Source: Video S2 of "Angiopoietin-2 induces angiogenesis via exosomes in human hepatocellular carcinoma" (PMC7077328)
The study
The authors isolate exosomes (small secreted vesicles) from human hepatocellular carcinoma (HCC) cell lines, add them to human umbilical vein endothelial cells (HUVECs), and test what angiopoietin-2 (ANGPT2) carried by the exosomes does and what becomes of it.

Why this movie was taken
It is a live-cell recording to follow exosomal ANGPT2 in recipient HUVECs; a companion movie uses exosomes from Hep3B cells, this one from MHCC97H cells. HUVECs were transfected 48–72 h earlier with a plasmid for Rab11-EGFP (green; Rab11 takes part in cell recycling) and then cultured for 12 h with exosomes from MHCC97H cells expressing ANGPT2-mCherry (red). Yellow means red and green overlap in the image. Single panel, two-colour fluorescence on black. A white arrow is drawn on the frames; the text does not say what it marks. No clock or scale bar is visible in the frames seen, and the frame interval is not given.

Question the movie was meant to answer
Where is the exosome-derived ANGPT2 signal relative to Rab11 in a live HUVEC, and what happens to it over time?

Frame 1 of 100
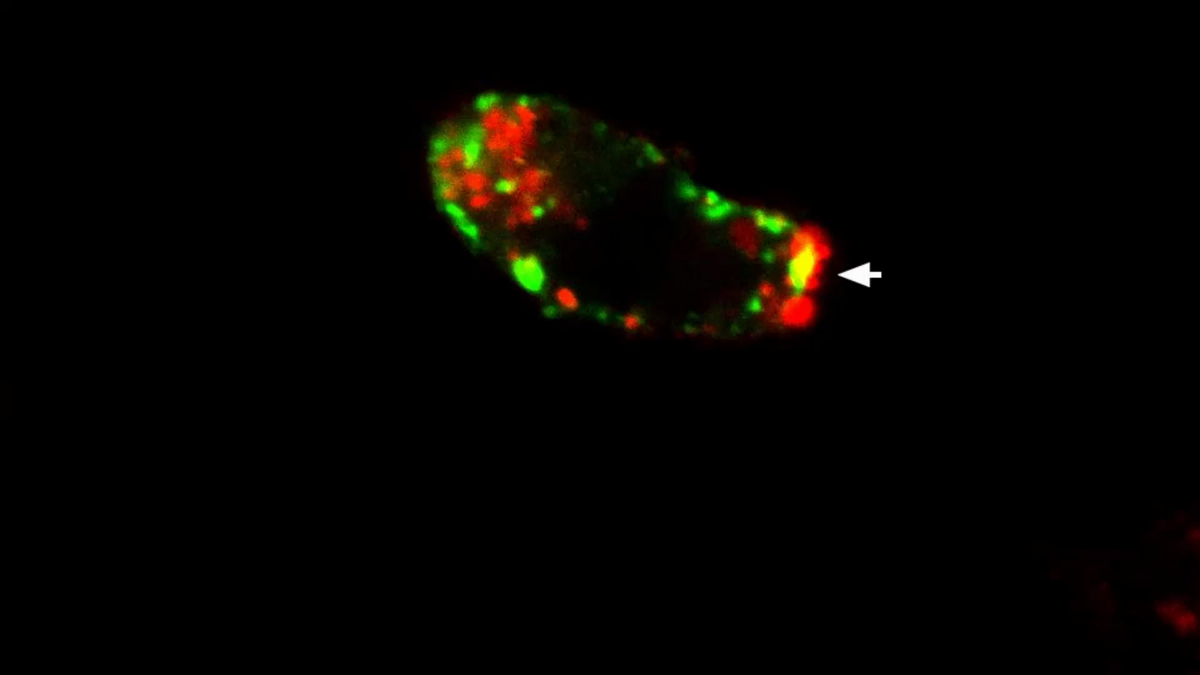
This endothelial cell holds tumour-exosome cargo in many separate compartments: after 12 h, ANGPT2-mCherry fills vesicles clustered at one end of the cell and a few lone vesicles along the edge. At the opposite tip, larger ANGPT2 bodies form a cap, about a third of it beyond the Rab11-marked edge; without a membrane marker, these could lie in the cell's outermost rim or be exosomes clumped on its surface. Because the mCherry came in with the exosomes, its signal marks tumour-derived ANGPT2, not the cell's own supply. A fainter neighbour carries mCherry without visible Rab11-EGFP, probably having taken up exosomes without expressing the plasmid.

Internalised cargo generally passes through early endosomes and is then either sent to lysosomes for degradation or returned to the surface by recycling endosomes; in HeLa cells, Rab11 helps form recycling vesicles and tether them to the plasma membrane (PMC4571095). Here Rab11 marks puncta and larger patches mostly in the peripheral cytoplasm, around a dark interior that is probably the nucleus, with some patches inside the ANGPT2 cluster.

Most ANGPT2 vesicles lie beside Rab11 compartments rather than in them; many could be late endosomes or lysosomes, where mCherry survives acid well (PMC3931630). The strong exception is the arrowed tip, where a Rab11 structure overlaps ANGPT2 right at the cell margin. That placement fits cargo entering a recycling route, but bright adjacent organelles can also overlap optically, and one frame cannot show release. The test is whether the two signals move together, separate or leave the cell.

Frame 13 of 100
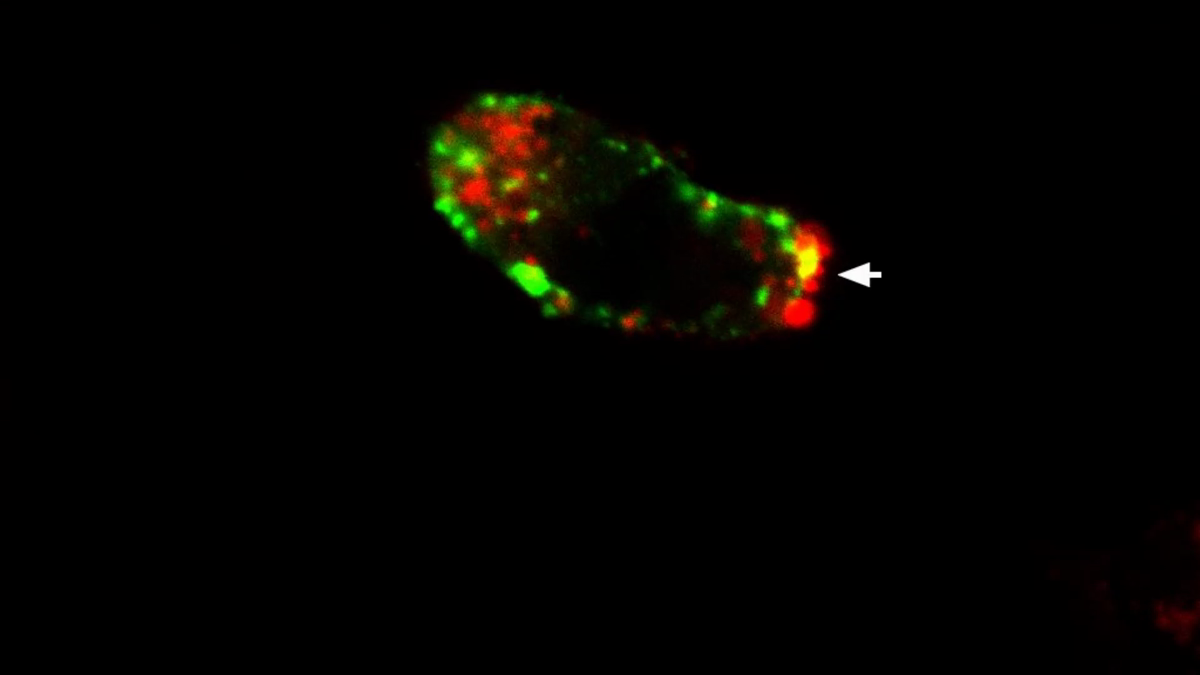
The recycling compartment is remodelling around cargo that mostly stays put. The clearest case is a lone ANGPT2 vesicle on the lower cell margin: its mCherry weakens stepwise while Rab11 signal appears over it, as the large Rab11 body next to it stretches until the two touch. This could be a Rab11 endosome docking on the vesicle, perhaps exchanging membrane or cargo. A Rab11 compartment sliding above a vesicle that is leaving the focal plane would look similar, so transfer is not shown.

At the arrowed tip, Rab11 and ANGPT2 still overlap, which makes a chance passing contact less likely, but the shared area has become smaller and narrower. The Rab11 membrane there may be reshaping or partly separating from its cargo. The large round ANGPT2 body beside it barely changes and remains without obvious Rab11, consistent with a storage or degradative compartment. The cell outline holds steady, and no ANGPT2 visibly leaves the cell.

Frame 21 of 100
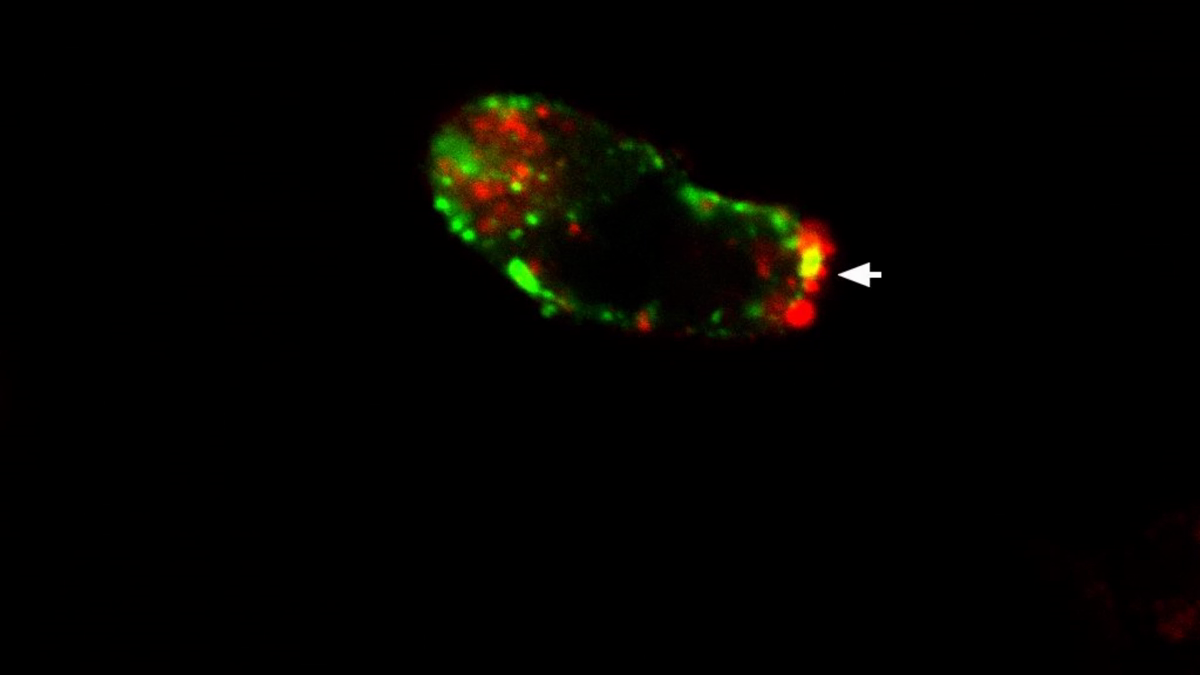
Rab11 membranes keep changing shape along the cell margin, while the arrowed ANGPT2-Rab11 association persists. The large Rab11 body on the lower margin narrows from a plump patch to a rod, and a thin process now runs from its end toward the lone mixed vesicle. Recycling endosomes commonly form tubules, so this is probably tubulation, though rotation or a focus change could look similar. The vesicle's mCherry has faded to a trace. Transfer into the tubule is possible, but no ANGPT2 can be followed along it, and loss of focus or bleaching remains plausible, since the neighbour's mCherry also dims.

Along the upper margin, separate Rab11 puncta draw together into a more continuous band. At the tip, Rab11 from this side briefly extends to the overlap and then withdraws, leaving a smaller, compact shared spot. Its persistence favours stable association over chance passing, but not yet export: the bulk of the tip's ANGPT2, including the large round body, stays put.

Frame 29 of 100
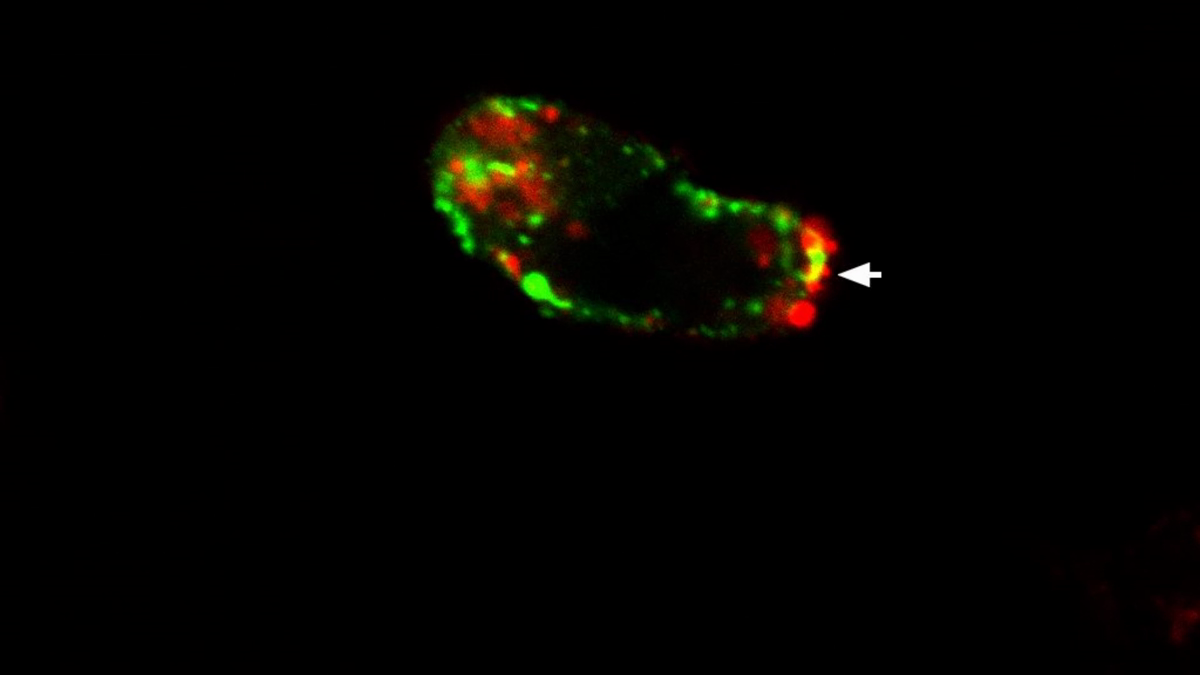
Rab11 membranes are now forming contacts with ANGPT2 at several sites, not only at the arrowed tip. Within the large ANGPT2 cluster, scattered Rab11 puncta give way to a short, bright, partly overlapping strand, probably a recycling tubule threading between cargo-laden endosomes. On the lower margin, a mixed ANGPT2-Rab11 structure appears behind the large Rab11 body and brightens. That body slides a little toward the tip and changes from a rod to a rounded head with a tail, which strengthens the case for tubulation, but its tail carries no clear ANGPT2.

Farther along this margin, another lone ANGPT2 vesicle briefly shows overlap, then drops to a trace. Release, transport or focus loss could each explain this; the softening of other ANGPT2 vesicles makes a focus shift a serious possibility.

At the tip, the compact shared spot lengthens into a curved band against the ANGPT2 body, so the association is remodelling, not steadily separating. The round body beside it stays put.

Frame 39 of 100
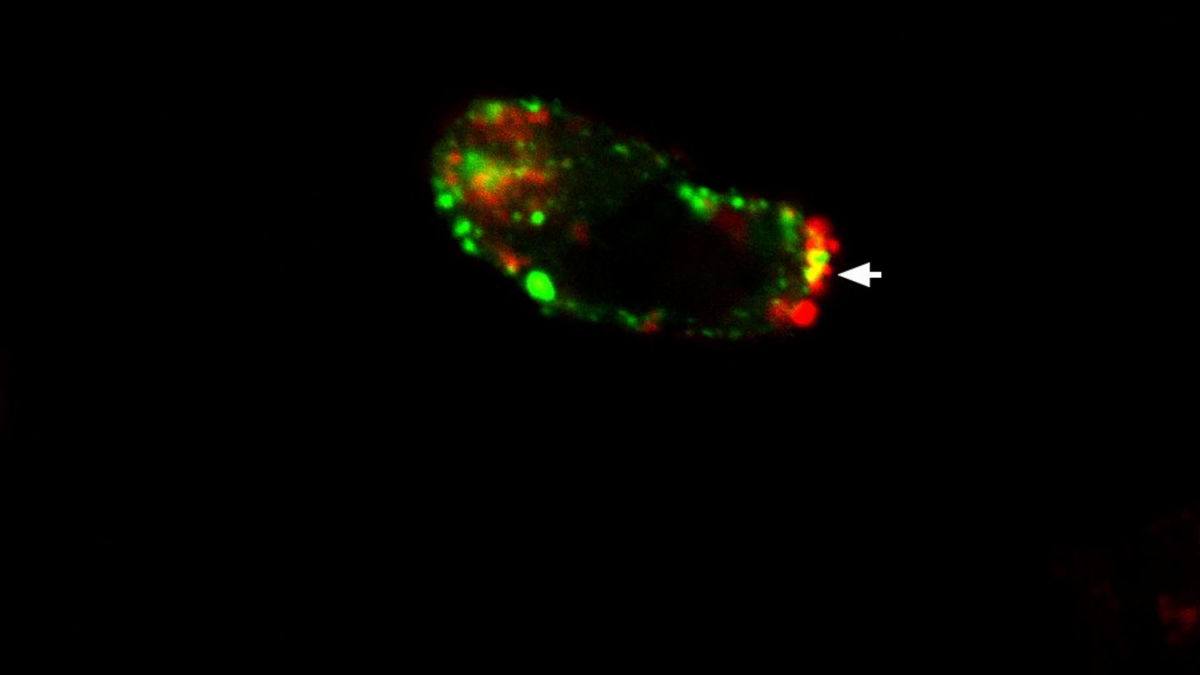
The Rab11 compartments are rounding up, while one ANGPT2 body changes place. The large Rab11 body on the lower margin loses its tail and becomes a smooth oval, as a short-lived tubule would if it retracted or was cut off. The Rab11 strand in the large ANGPT2 cluster gives way to diffuse partial overlap, so that contact was brief or its membrane left the focal plane.

A dim ANGPT2 body behind the tip holds still at first, then shifts away from the tip to lie against a Rab11 patch on the upper margin. This is probably transport along the cytoskeleton, but it runs inward rather than toward release, and the two signals sit side by side.

The lone ANGPT2 vesicle farther along the lower margin, which I had seen drop to a trace, regains signal in place, so focus loss now explains it better than release. At the tip, the curved shared band shortens into compact lobes but stays attached to ANGPT2; no export is visible.

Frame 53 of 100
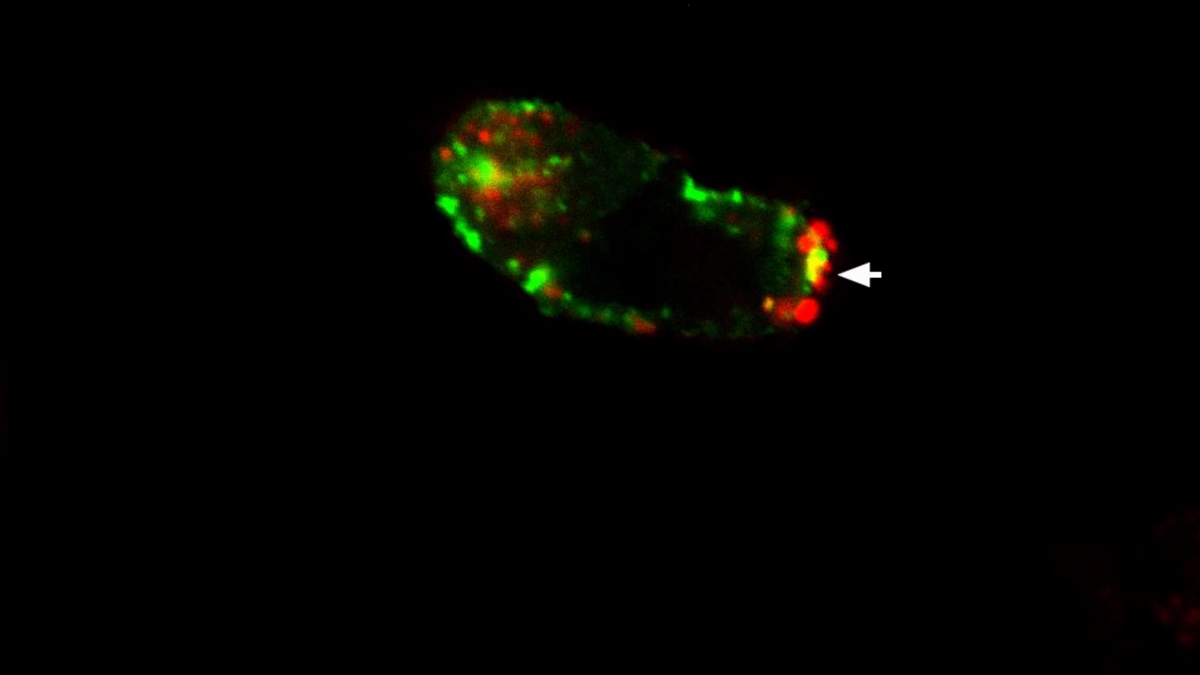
ANGPT2 and Rab11 compartments are changing partners, while the arrowed tip association holds. On the lower margin, an ANGPT2 vesicle comes up on the tip side of the large Rab11 body and stays against it. The mixed structure behind that body is still visible as the new vesicle appears, so this is probably a second vesicle, not the same one passing through. The Rab11 body then shrinks from a smooth oval to an irregular patch, perhaps by shedding membrane or leaving the focal plane; the ANGPT2 stays beside it, not inside.

The dim ANGPT2 body near the upper margin holds together for most of the interval, then abruptly gives way to small puncta and nearly vanishes. Fission or movement out of focus fits better than steady bleaching, and no signal crosses the cell edge.

Beside the large round ANGPT2 body, a small mixed punctum appears in the last few frames and brightens in both signals, a possible new recycling contact. At the arrow, the separate shared lobes become more continuous, and a round ANGPT2 body takes shape on their inner side, again without visible export.

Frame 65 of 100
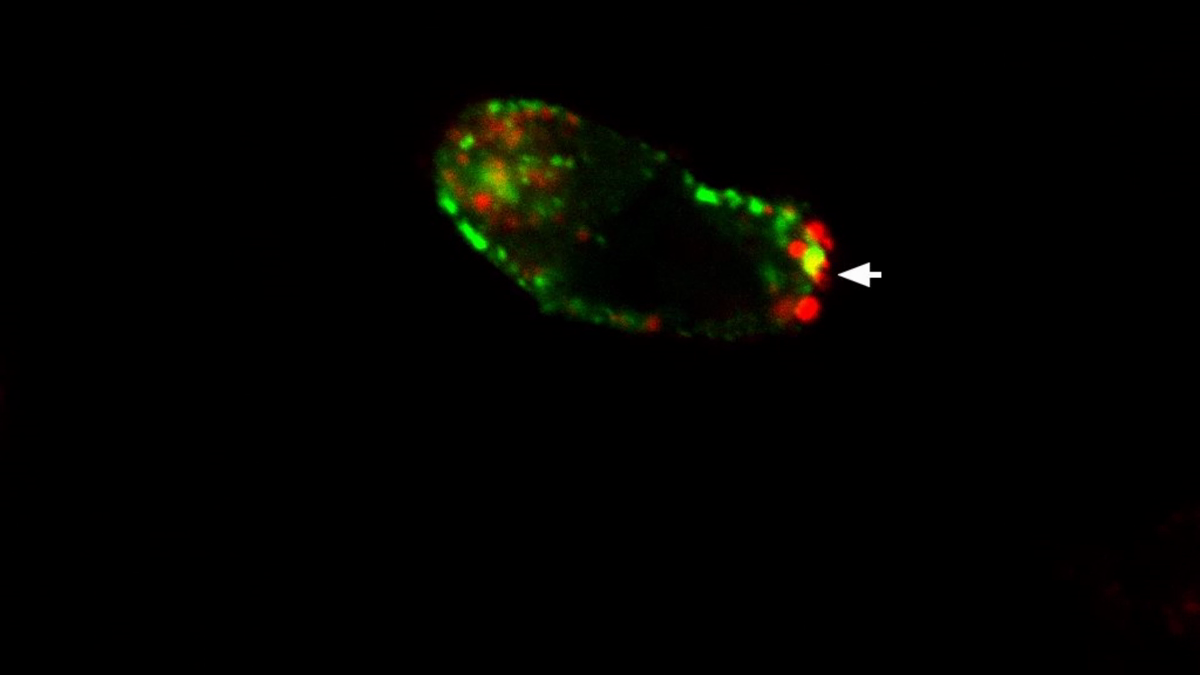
A large Rab11 compartment on the lower margin disappears from view while the arrowed association holds. The body shrinks slowly, then collapses abruptly to a small punctum as a thin Rab11 strand briefly links its position toward the large ANGPT2 cluster; only dim traces remain. That sequence fits a recycling endosome dispersing through tubules and small carriers, although drift out of focus could contribute. Its neighbouring ANGPT2 vesicle also fades, but no cargo can be followed along the strand. Farther along this margin, another ANGPT2 vesicle stays beside Rab11 membrane, so the loss is local.

On the upper margin, the Rab11 patch breaks into a row of beads, perhaps by fission, and a small ANGPT2 punctum comes to lie against the bead nearest the tip. The bright mixed punctum beside the round ANGPT2 body is lost at once, but a dimmer mixed punctum appears a short step toward the arrowed spot and remains there. It may be the same vesicle, moved or partly out of focus, or another one, so the length of that contact is uncertain. At the arrow, the shared band compacts into a rounded spot as the ANGPT2 body on its inner side stands further clear of it. This is remodelling within the tip; no export is visible.

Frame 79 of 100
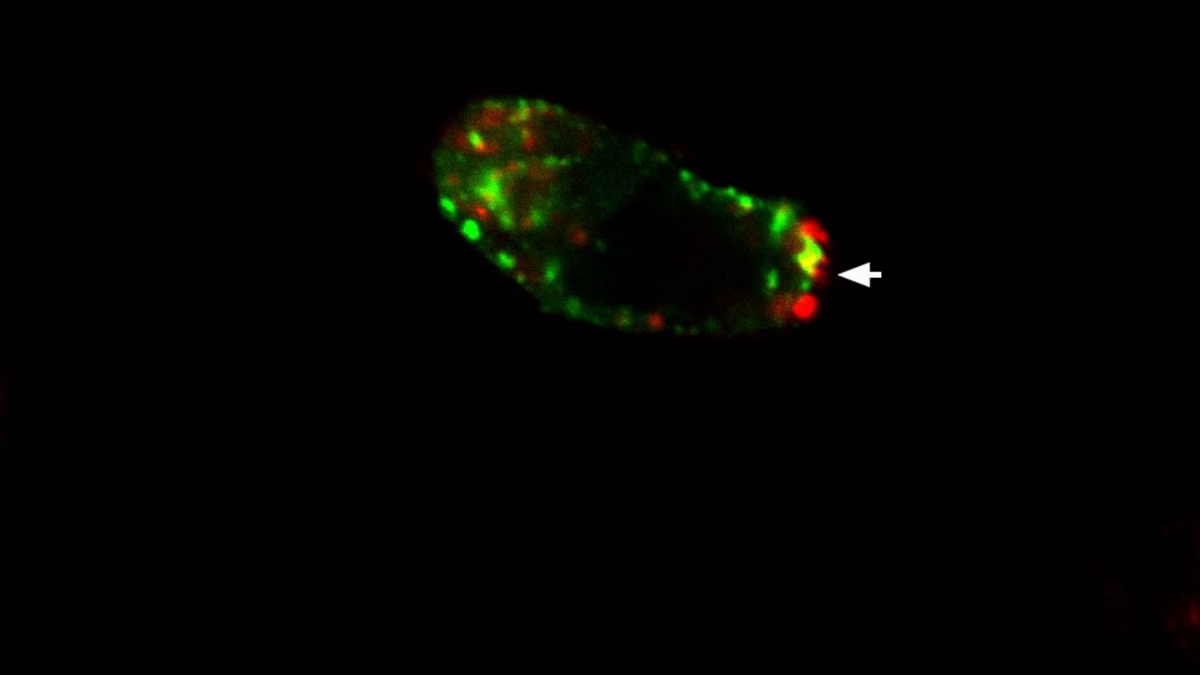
Rab11 membrane is regrouping around the arrowed tip, and the ANGPT2 there keeps its place. Along the upper margin, the Rab11 beads briefly rejoin into a band, which then thins as a bright patch builds where this margin meets the tip. Recycling membrane probably moves along the margin and gathers there, although no single carrier can be followed. A compact Rab11 punctum also forms just inside the tip, where the dim mixed punctum had been, now with little ANGPT2. Cargo may have left that contact, but bleaching or focus could also dim it.

The ANGPT2 body on the tip's inner side fades early as a separate body, by merging, moving or losing focus. The shared spot then opens from a round shape into an irregular, branched one, so the association is still remodelling. Late on, a small ANGPT2 punctum appears beneath the thinning band, and a mixed bead follows on the margin, possibly a new recycling contact.

Beside the large ANGPT2 cluster, a Rab11 rod shrinks, then returns as a bright round body. Such recovery makes focus drift or regrouping plausible for the earlier lower-margin collapse too.

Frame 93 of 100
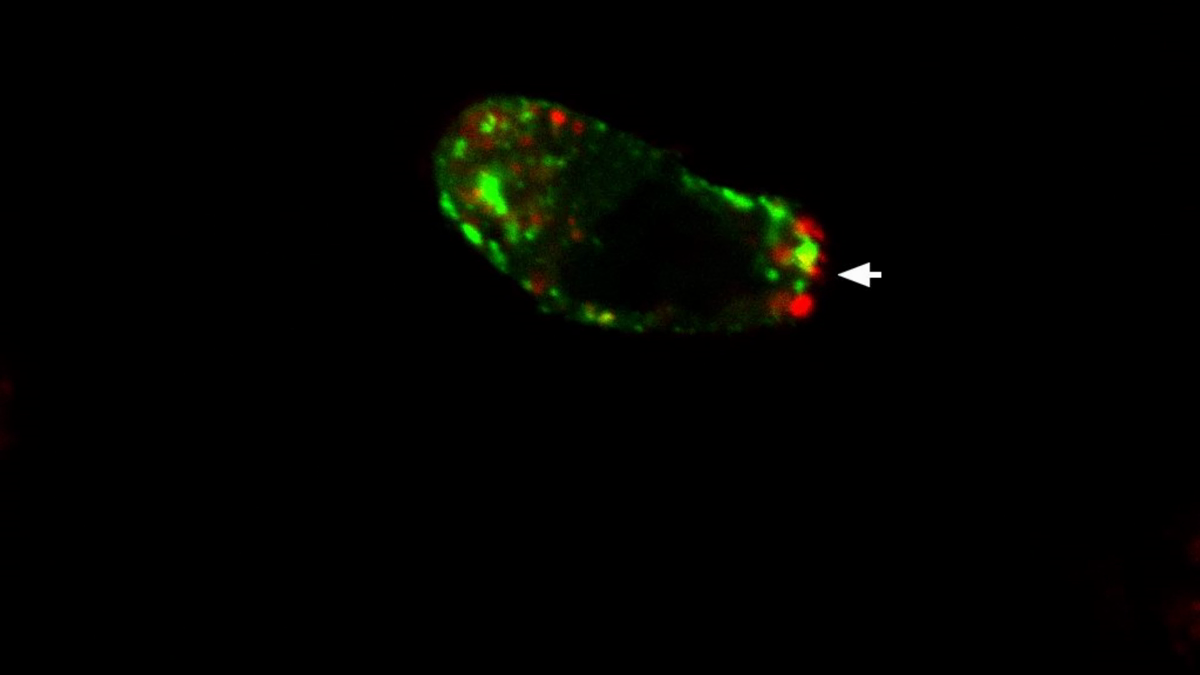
Rab11 membrane is consolidating, while its contacts with ANGPT2 vesicles away from the tip form and end quickly. Along the upper margin, the thinned band refills from beads into a nearly continuous strip reaching the tip, and in the large cluster diffuse Rab11 gathers into one bright body. Recycling endosomes probably fuse or crowd together here, and ANGPT2 mostly stays beside them.

On the lower margin, the lone ANGPT2 vesicle holds steady, then abruptly fades as a mixed punctum shows briefly nearer the round ANGPT2 body. A fast jump is possible, but no path links them. A second vesicle behind it drifts slowly away from the tip, inward along the margin. At the last step, a bright mixed structure appears abruptly where that vesicle had been, with a fainter mixed spot just behind it. Either the vesicle gained Rab11 or it moved on as another structure arrived or came into focus.

At the tip, an ANGPT2 body shows on the inner side of the shared spot in the last few frames, closer to the large round body than the one that faded earlier; it may be that body shifted, or another. Within the arrowed shared spot, ANGPT2 is strongest toward the round body, and the half toward the upper margin becomes mostly Rab11. Sorting could do this, but so could general mCherry dimming. The association still lasts, and export remains unseen.

